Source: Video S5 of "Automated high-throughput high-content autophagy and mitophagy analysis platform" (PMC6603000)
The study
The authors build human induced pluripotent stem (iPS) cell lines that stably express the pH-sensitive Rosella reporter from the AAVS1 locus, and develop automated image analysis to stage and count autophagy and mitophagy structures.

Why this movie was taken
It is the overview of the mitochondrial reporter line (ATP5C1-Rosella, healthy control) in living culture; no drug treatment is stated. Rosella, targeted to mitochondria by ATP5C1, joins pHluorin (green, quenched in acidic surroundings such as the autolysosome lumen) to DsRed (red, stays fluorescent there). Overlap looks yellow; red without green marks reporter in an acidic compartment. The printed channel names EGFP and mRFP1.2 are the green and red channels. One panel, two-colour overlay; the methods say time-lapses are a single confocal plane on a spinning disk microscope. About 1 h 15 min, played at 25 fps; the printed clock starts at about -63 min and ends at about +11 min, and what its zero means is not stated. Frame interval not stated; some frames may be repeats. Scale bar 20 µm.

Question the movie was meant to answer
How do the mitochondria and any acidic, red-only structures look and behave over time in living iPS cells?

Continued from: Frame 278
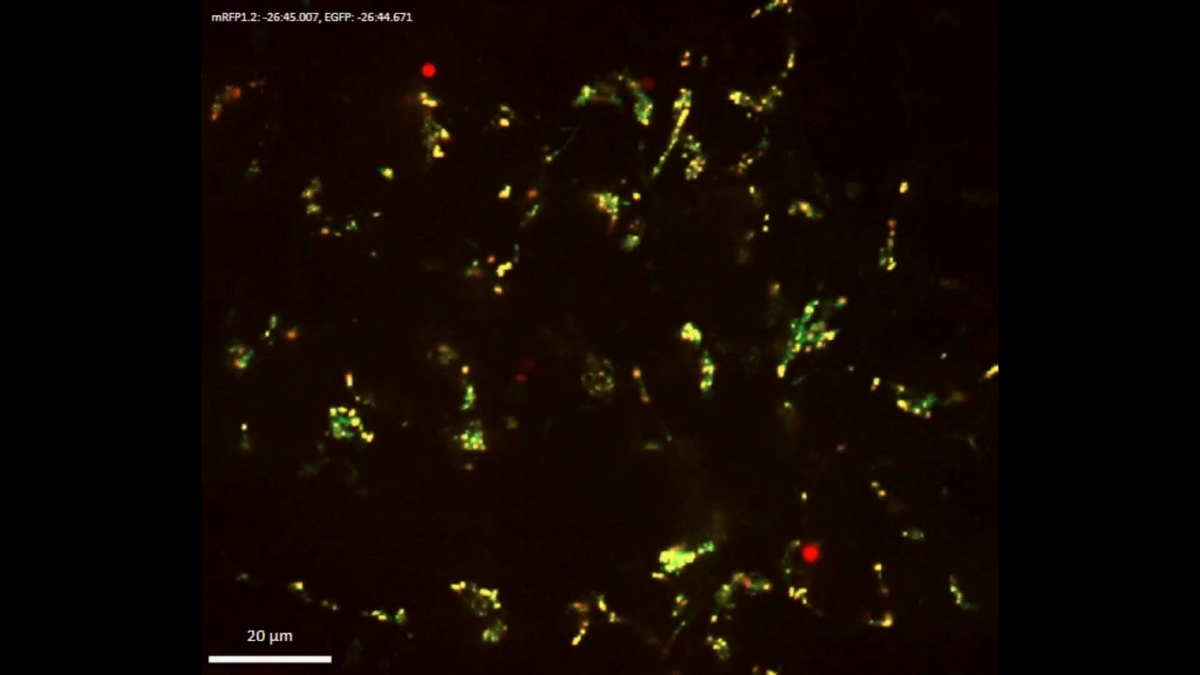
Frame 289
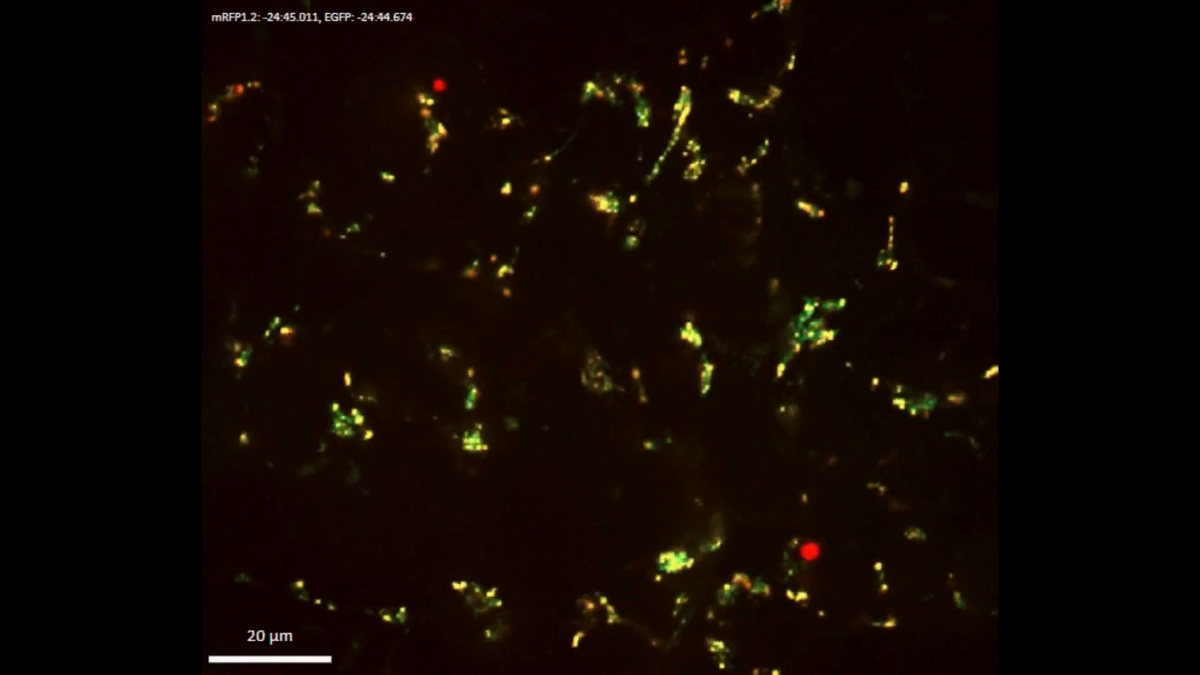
The cells keep their mature acidic bodies while these drift in and out of the imaged plane, and again no mitophagy event begins. The upper DsRed-only body stays strong until about -26:15 and is dim from -25:45, but its faint remnant stays visible 2 to 3 µm closer to the neighbouring mitochondrial chain, where it returns to full strength within one 15-second step by -24:45. Acid digestion would not recover that fast, so this is probably one body moving in depth. The large body regains a section of nearly 4 µm by -25:15 and stays round and pHluorin-negative, so its recent fading did not consume it. The faint bodies by the upper arc and left of centre fade.

Left of centre, a small mitochondrial rod leans toward DsRed for about a minute, its pHluorin-to-DsRed ratio falling from about 0.9 to 0.6, then recovers by -24:45 in the same place. It was therefore not committed to an acidic lumen; because it also dims on the way, focus may contribute.

The central ring loses its outline and becomes a compact, irregular cluster with both signals, which weakens my vacuole suggestion. At upper right, a mitochondrial chain straightens into a thin beaded line, probably under motor tension.

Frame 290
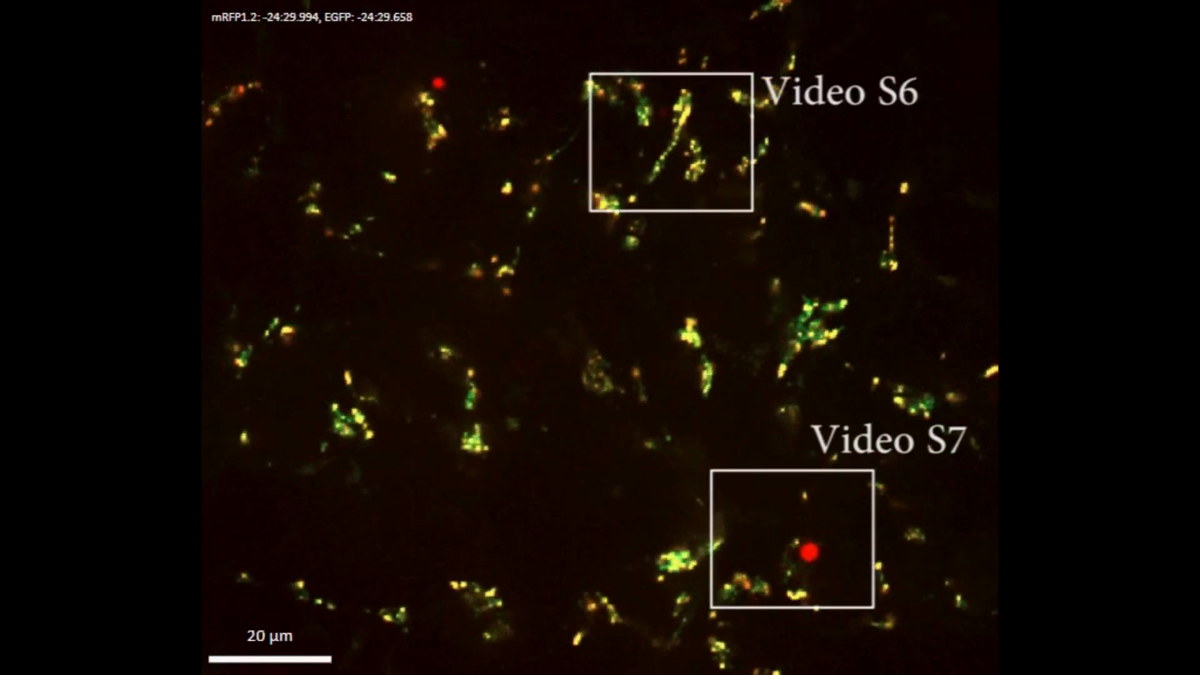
In this one 15-second step the cells largely keep their layout and no mitophagy event begins, as expected if mitochondria move only a micrometre or so in that time. The clearest change is just right of the region marked Video S6, where a faint vertical string of mitochondria is replaced by a compact grain and a short streak. Contraction or transport could do this, but so could a slack thread tilting through the focal plane. At the top of the central pair of clumps, a dim patch becomes a brighter, DsRed-leaning grain, which still carries some pHluorin and so is not evidence of acidification.

The large body, inside the region marked Video S7, stays round and pHluorin-negative without visible uptake of nearby mitochondria. The upper body persists, slightly smaller in section. A very faint DsRed-only spot becomes slightly easier to see between the upper arc and the beaded chain; it could be a small acidic body entering focus, but one frame cannot establish that.

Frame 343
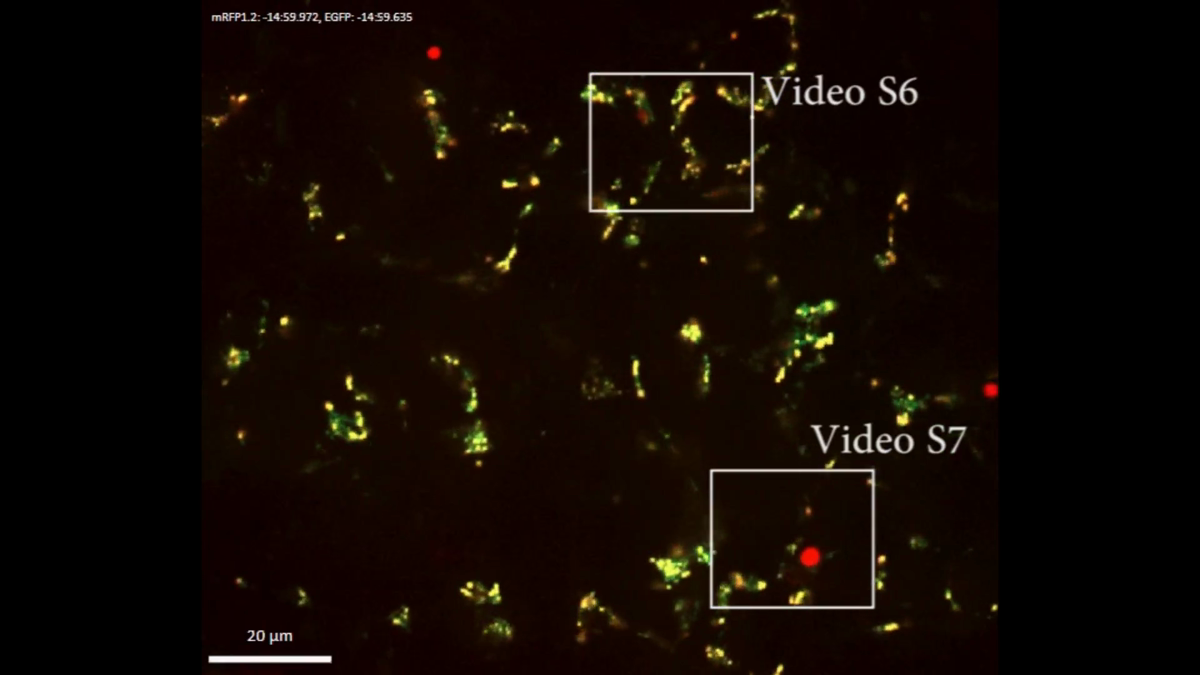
The cells bring an acidic body and the upper arc's mitochondria together again, as near -53:00 and after -43:00, and the frames show contact, not capture. The faint DsRed-only spot in the Video S6 region brightens, moves 2 to 3 µm to the right limb of the arc, and stays on or beside it from about -21:00, gradually lying lower along it. No piece of the limb can be followed losing pHluorin. Repeated meeting without delivery fits transient lysosome-mitochondrion contact, although proximity in one plane does not prove tethering.

Beside it, the long beaded chain thins from about -20:00 and is broken by the end. Drp1-driven fission under tension could do this, as could the middle leaving focus. Its upper part leans toward DsRed near -21:00, then largely recovers pHluorin, so it was probably not delivered.

The large body dims and narrows to about 3 µm at -20:30, then is back to 4 µm and full brightness by -17:30, still pHluorin-negative, another reversible passage through focus. The upper body travels about 5 µm from its chain by -21:00, then stays nearby. At the right margin, a mixed-signal streak gives way to a DsRed-only body; it could be maturing mitophagy, but a body drifting in is more likely.

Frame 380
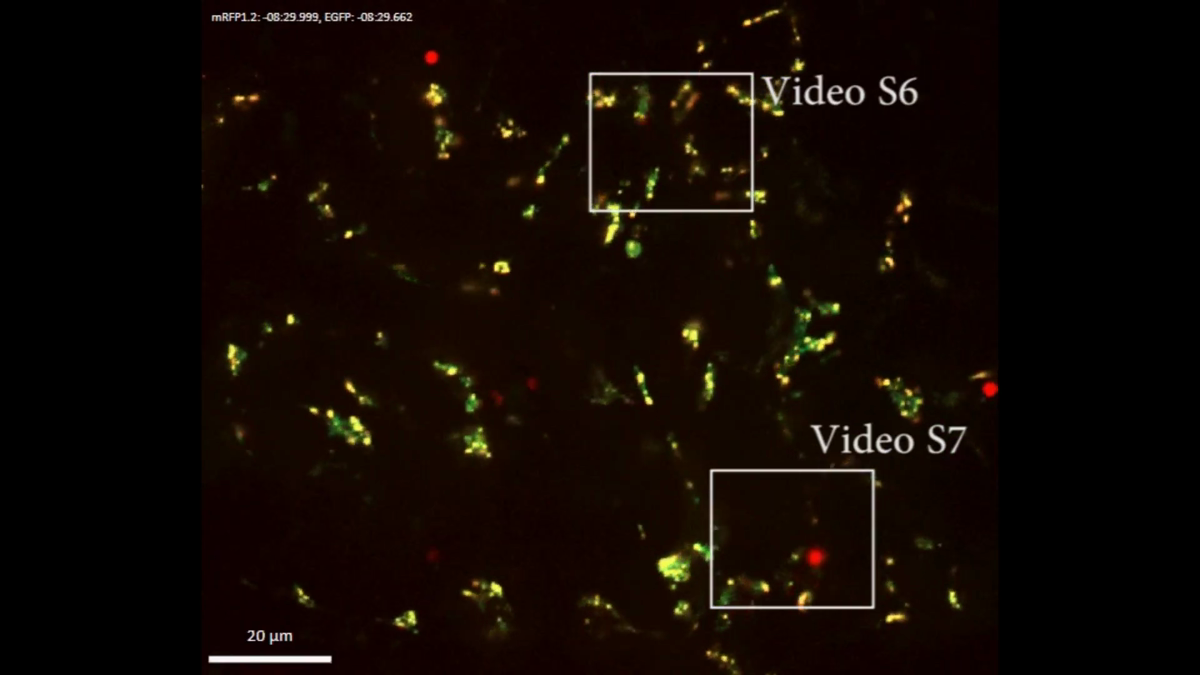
The cells rearrange mitochondria without a traceable delivery to an acidic compartment. Just below the Video S6 region, a compact mitochondrial structure that is already rounded fills out from about 2 to 2.5 µm across and brightens, with pHluorin exceeding DsRed. Its interior is therefore not acidified. Swelling, a mitochondrion curled on itself, or simply its widest part coming into focus could explain the change, which is not in itself evidence of mitophagy.

Within that region, the small acidic body stays beside its clump, drops a little below it and dims by -09:45, then reappears closer in, as expected for a body moving through focus. Part of the broken chain leans toward DsRed again, but pHluorin persists alongside.

Left of that region, a thin mitochondrial strand separates into two clumps by -12:00, while two grains above later become joined by a beaded line. Fission and tubule extension are possible, though unproven in one plane.

The large DsRed-only body fades to little more than half and blurs by -09:00, then partly recovers within 30 seconds, so focus explains its narrowing better than digestion. The right-margin body persists, favouring a mature acidic body. Faint ones appear near the centre and at lower left without visible mitochondrial precursors.

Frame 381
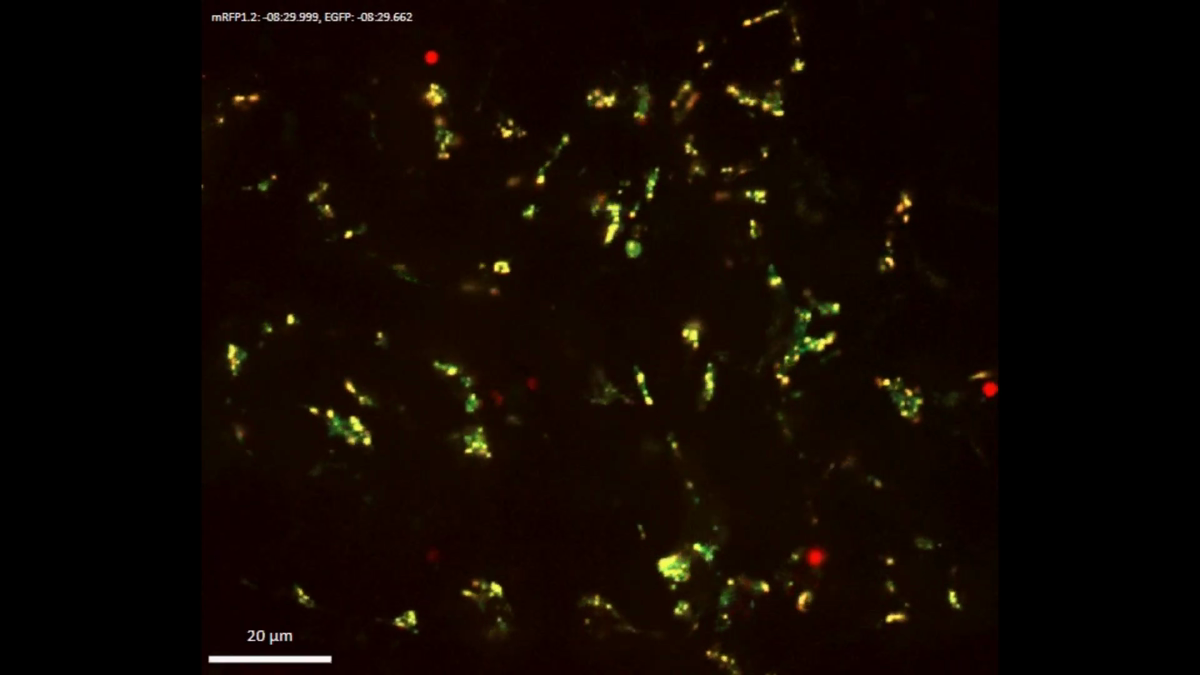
The cells have not advanced: the printed clock is unchanged at -08:29.999 and every mitochondrion and acidic body sits exactly where it was, so this is the same exposure with the region outlines and labels removed. It adds no evidence about transport, fission or mitophagy.

The uncovered image does clarify some anatomy. At the upper right of the former Video S6 region, mitochondria form a nearly continuous chain ending in a small cluster, and at its lower left a clump extends unbroken across the old border. Above the former Video S7 region, a faint mitochondrial strand appears only because the outline no longer hides it, so it is not a new extension.

The dim DsRed-leaning spot still touches the lower end of its clump, the rounded mitochondrial sphere keeps pHluorin, and the large, upper and right-margin bodies remain DsRed-only, as already described.

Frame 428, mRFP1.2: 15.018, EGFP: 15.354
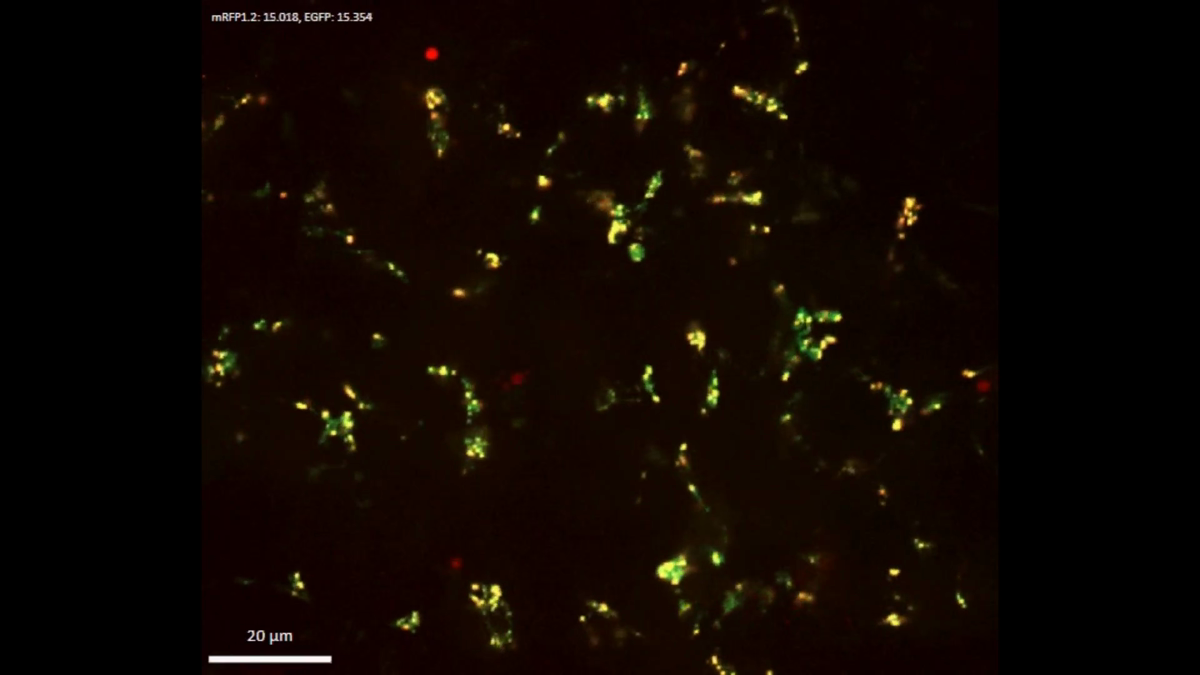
The cells' large mitolysosome-like body loses its sharp, bright section, probably by leaving the focal plane rather than by finishing digestion. It stays compact until about -07:00, then by -05:45 gives way to a weak, broader DsRed-only haze that lingers to the end. Defocus would spread the signal this way, as its earlier reversible fades suggest; membrane rupture could too. The right-margin body dims later, mostly after -03:00, while the upper body stays bright, so general bleaching is unlikely. The lower-left body brightens and shifts about 3 µm, and the faint central pair fades, returns, and ends as one visible spot.

Small acidic bodies come and go near mitochondria. One flashes beside the large body at -08:15, and one, perhaps the same, is below it at -07:30. The body on the upper arc lies on the limb at about -07:30, but by -04:30 a DsRed-only body is about 5 µm below it; if it is the same one, it has left without visible delivery.

Mitochondria keep regrouping: grains above the lowest bright clump become joined by a thin strand from about -04:00, and a lower-left cluster opens into a loop. Tubule extension or focus could explain both. The rounded sphere keeps pHluorin, and no mitochondrion can be followed into a DsRed-only state.

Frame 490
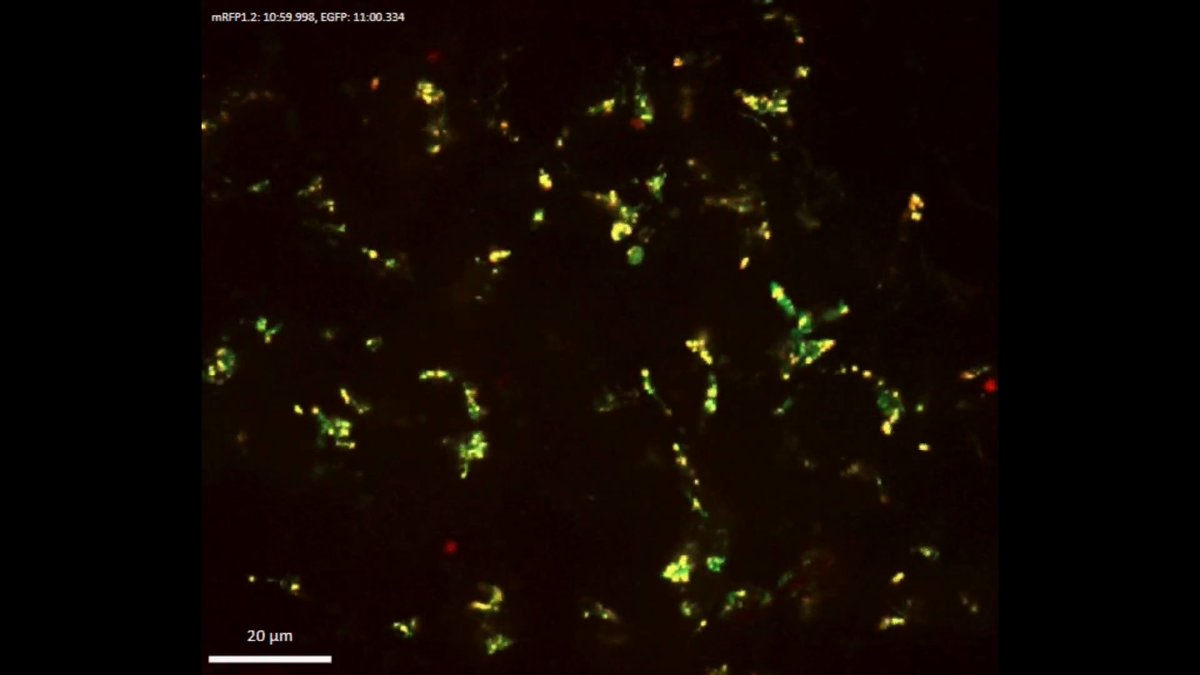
The cells extend and join their mitochondria while no delivery to an acidic compartment can be followed. The large right-hand network grows an arm about 7 µm long: an isolated grain at its upper edge brightens, a faint link to the core is visible by about 04:30, and by 07:15 it is a thick, pHluorin-rich rod. A beaded string also becomes clearer beside the neighbouring cluster from about 09:00. Tubule extension or fusion could do this, though a strand tilting into focus could too. The lower-left loop ends as two separate pieces.

Below the central chains, a lone grain is faint and DsRed-leaning from 03:00 to 05:45, its pHluorin about half its DsRed, then brightens to nearly equal signals by 07:15. It can be followed throughout, so it was not captured; matrix pH or focus could explain the change.

The large body's haze briefly gathers into a brighter, more compact patch near 02:00 and again near 06:00 before weakening, so the body probably still exists out of focus. The right-margin body brightens by 03:45, then crosses the field edge and returns near the end, while the upper one fades mostly after 08:30. The small body is visible again at the upper arc from about 06:00, and the sphere keeps pHluorin.

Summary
These iPS cells keep nearly all of their ATP5C1-Rosella in non-acidic mitochondria, where pHluorin and DsRed shine together, and a little in round DsRed-only bodies, probably mitolysosomes that have lost pHluorin to acid. From -63 to +11 min the mitochondria move, bend, separate and regroup within minutes, while many clusters hold their places. The right-hand network compacts by -41:30, spreads again by -35:30 and gains a 7 µm arm by 07:15.

The large acidic body is DsRed-only from the first frame and stays near the same mitochondria. It dims and recovers near -44:00, -29:00, -20:30 and -09:00, then becomes a haze after -07:00 that re-brightens near 02:00 and 06:00. The upper body also vanishes and returns, at different times. Such reversals fit movement in depth, not digestion. A small acidic body repeatedly lies beside the upper mitochondrial arc. No mitochondrion can be followed into a lasting DsRed-only state.

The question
The movie answers this partly. It clearly shows how the two compartments look: short rods, grains and beaded chains carrying both signals, against sparse, round DsRed-only bodies up to about 4 µm wide (frames at -62:59, -48:45 and -26:45). It shows acidic bodies persisting for most of the recording and meeting mitochondria without visible uptake; the authors' close-ups of the same cells label two such meetings "kiss and run", at -53:15 on the arc and at about -42:00 on the large body. It does not show how the bodies form or end: the candidates at -41:30 did not mature, and the large body was probably out of focus at the end. One plane cannot give a reliable mitophagy rate.

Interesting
First, some mitochondria lean toward DsRed and then regain pHluorin in place: a rod near -26:00 (pHluorin-to-DsRed ratio about 0.9, then 0.6, then 0.9) and a grain between 03:00 and 07:15. A lone upper-right grain falls to about a quarter by -49:15, partly recovers at -48:30, then fades. This could be a brief fall in matrix pH without capture. Confidence is low, because each also dims, so focus could mimic it. Fast z-stacks with a membrane-potential dye and a second matrix pH sensor would test it.

Second, a mitochondrial structure below the Video S6 region is already a compact sphere by about -21:00, fills out to about 2.5 µm after -15:00 and keeps strong pHluorin through 11:00. It could be swelling or a mitochondrion curled on itself. I am fairly sure of the shape, not the cause; correlative electron microscopy, or matrix and outer-membrane markers together, would distinguish them.

Third, a small acidic body lies at the lower end of the upper arc's right limb from about -54:00, beside its upper end from -43:45 to -26:00 with gaps, along the limb again from -22:00, about 5 µm away near -04:30, and back from about 06:00. This could be repeated lysosome-mitochondrion contact without delivery. In human iPSC-derived neurons such contacts last about 88 s on average (PMC7985376), so minutes of proximity here may comprise several contacts. Confidence is moderate for recurrence, low for tethering or for its being one body. LAMP1 and LC3 markers in 3D, with Rab7 manipulation, would test it.

